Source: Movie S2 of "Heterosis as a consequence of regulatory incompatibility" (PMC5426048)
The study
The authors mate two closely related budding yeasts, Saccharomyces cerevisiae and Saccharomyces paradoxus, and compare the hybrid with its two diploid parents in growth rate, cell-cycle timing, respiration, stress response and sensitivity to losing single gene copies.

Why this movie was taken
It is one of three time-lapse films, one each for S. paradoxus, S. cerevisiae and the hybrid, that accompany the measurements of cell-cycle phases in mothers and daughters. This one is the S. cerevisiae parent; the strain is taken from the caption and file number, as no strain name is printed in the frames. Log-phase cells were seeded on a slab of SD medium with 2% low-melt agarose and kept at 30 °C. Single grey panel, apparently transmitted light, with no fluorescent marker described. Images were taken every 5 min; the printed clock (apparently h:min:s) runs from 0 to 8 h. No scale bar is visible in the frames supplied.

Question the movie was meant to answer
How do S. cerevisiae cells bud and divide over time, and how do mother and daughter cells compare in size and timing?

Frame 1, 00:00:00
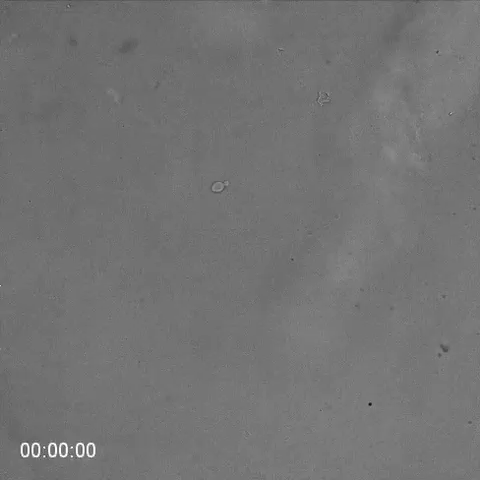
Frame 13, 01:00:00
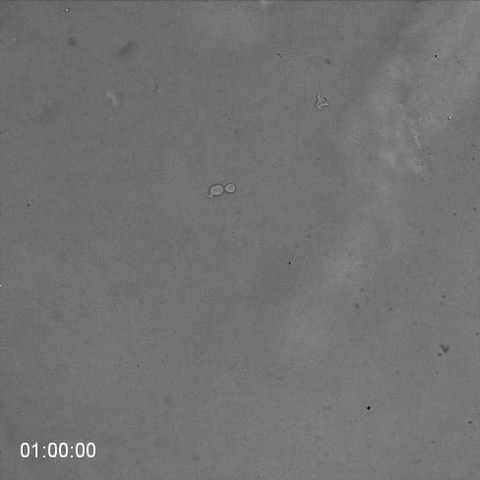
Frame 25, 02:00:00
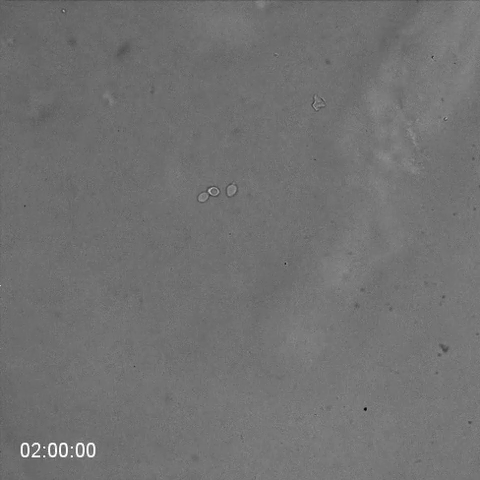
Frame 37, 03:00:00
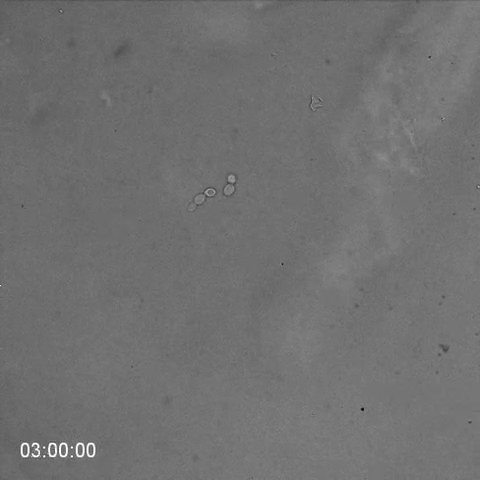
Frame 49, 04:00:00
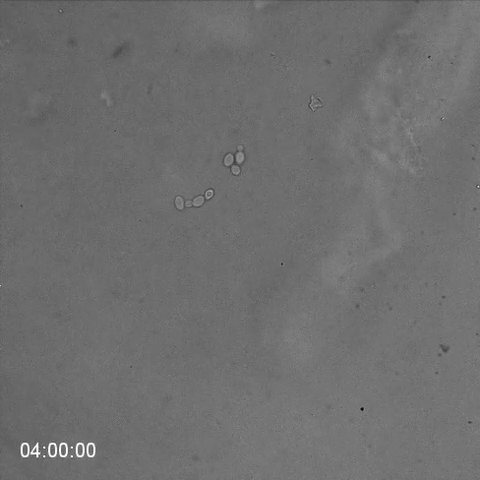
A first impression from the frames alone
The founder collapses within one 5-min interval and its attached bud dips with it, then recovers. Seen: between 1:40 and 1:45 the founder's visible interior shrinks by about a third and keeps a bright rim and dark centre. The joined bud contracts at 1:45 and has recovered by 1:50. The first daughter, already separated and only a cell width away, keeps growing. Inference: a medium-wide osmotic shock should also have shrunk the first daughter, so a local loss of turgor or membrane integrity in the founder fits better. The bud's brief dip may mean the neck was still partly open and then sealed, which would protect a newborn from its mother's collapse. A local mechanical or light-induced shock to both cells is an alternative. One event, with no viability marker.

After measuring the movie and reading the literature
Mother yeast collapses; its attached bud survives
In one film, one mother yeast cell shrank by a fifth within five minutes and was not seen to bud again, while the bud still attached to it changed appearance for a single frame without measurable shrinkage, then grew and made a bud of its own.

This is one mother-bud pair in one of three films. The tests that would settle the mechanism (viability dye, neck marker, z-stack, faster imaging) cannot be run here, and the test of bud contraction came out negative.

The founder of this S. cerevisiae microcolony does collapse. Between 1:40 and 1:45 its bright interior falls from 90 to 72 px, a fifth rather than the third first claimed, and its peak brightness nearly doubles. A second edge definition agrees. It remains small, bright-rimmed and dark-centred to 8 h, with no new bud in the frames inspected. Death is an inference; its cause is untested.

The attached bud is subtler. In the same frame its centre turns from brighter than background to darker (+9 to -15), its rim brightens and its halo deepens; five minutes later all are back. This is the largest one-frame contrast spike of 533 cell-triplets in this film. Yet its outline falls only 2-3%, within noise. "Dips" is right optically; "contracts" is not shown. Compression makes the bud in frames 20 and 21 one image, but frame 22 is not a copy of a neighbouring frame. Debris and the separated first daughter are unchanged, which argues against a field-wide focus or osmotic event.

Timing permits the neck idea. The bud emerged at 0:55 and was 50 min old; the paper's median budded phase for S. cerevisiae mothers is about 66 min. It then grew from 55 to 71 px in 30 min and budded at 2:30, 95 min after emergence against roughly 105 expected from the paper's medians. It must have held a nucleus and shows no lasting delay.

The route is not established. A slight tilt beside the shrinking mother would change the bud's optics without its area, and I now rate this (35%) slightly above an open neck that sealed (30%). A vacuole can also make a dark disc, as in a hybrid cell with no collapsing neighbour, though that lasted three frames. Spikes of similar or larger size occur in crowded cells of all three films, so the flicker alone is not diagnostic; its coincidence with the collapse is the main evidence for linkage (about 80%, by any route).

No clear repeat was found in 0 of 2 other movies. The paper passages, Fig. 1 and Figure S1 do not report the event. The nearest result opened is in Aspergillus, where compartments next to a cut one can survive, helped by Woronin bodies. What is left is a single yeast anecdote worth a targeted ablation experiment.

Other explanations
1. Bud tilt or local refocus as the founder shrinks beside it (about 35%, slightly ahead of the open neck). For: area unchanged, only interior optics move; out-of-plane buds are common in the hybrid movie. Against: bud centroid moves only 0.1 px from frame 21 to 22 and its edge stays sharp; neither excludes a small z change.
2. Coincident vacuole appearance or movement in the bud (about 15%). For: a hybrid cell shows a similar dark disc with no collapse nearby. Against: that one lasts three frames; the bud's lasts one and coincides with the collapse.
3. Local mechanical or light shock to both cells (about 15%). For: the first daughter moved abruptly away 15 min earlier. Against: the first daughter, about a cell width away, is untouched.
4. Field-wide focus change, osmotic shock or video compression (together about 5%). Against: first daughter and debris unchanged at frame 22; no copied block.
The cause of the founder's own collapse is untested. Failure at the fresh separation scar fits the order (separation at frame 19, inclusion at 19-20, collapse at 22), but that is one sequence.

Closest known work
NEAREST OPENED: PMC5519613 (passages). In Aspergillus niger, after laser cutting the second compartment, 58% of hyphae kept growing in wild type and 17% without Woronin bodies; surviving wild-type apical compartments kept about 86% of their volume. Same: a cell connected to a destroyed neighbour loses little volume and lives. Differs: hyphal septal pores and plugs, induced wounds, many hyphae. Left as new: a single spontaneous collapse of a budding-yeast mother with a surviving bud and a one-frame flicker in it.
PMC12975127 (passages): laser wounds to single budding yeast; repair proteins move from bud neck to bud tip within 10 min. The passages read do not address a bud's fate when its mother dies.
PMC11657196 (passages): lifespan chip; death is scored as cells becoming flattened. Same kind of abrupt change; no bud fate in passages read.
PMC5597794 (passages): deaths occur in fission yeast under unstressed conditions.
PMC4009826, PMC10783438 (not opened; openings seen): diffusion barriers at the bud neck, for proteins and membranes.
Ten searches showed no report of a bud's transient at its mother's collapse. A further search on chitin-synthase lysis at separation could not be run, so that literature is unchecked.

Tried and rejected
Codec copy of the founder onto the bud: rejected by block matching. Global focus or drift: rejected by debris and first daughter. One-third shrinkage: replaced by 20%. True contraction of the bud: not supported by two edge definitions. My first radial tracker locked on to the founder for the bud; those rows were discarded and repeated with fixed centres. Spikes elsewhere: those viewed at frames 60 and 88 and in Movie S3 include piled or out-of-plane cells, but one hybrid cell shows a real dark disc without a collapse. Spikes in the S. paradoxus colony were seen only in an overview.

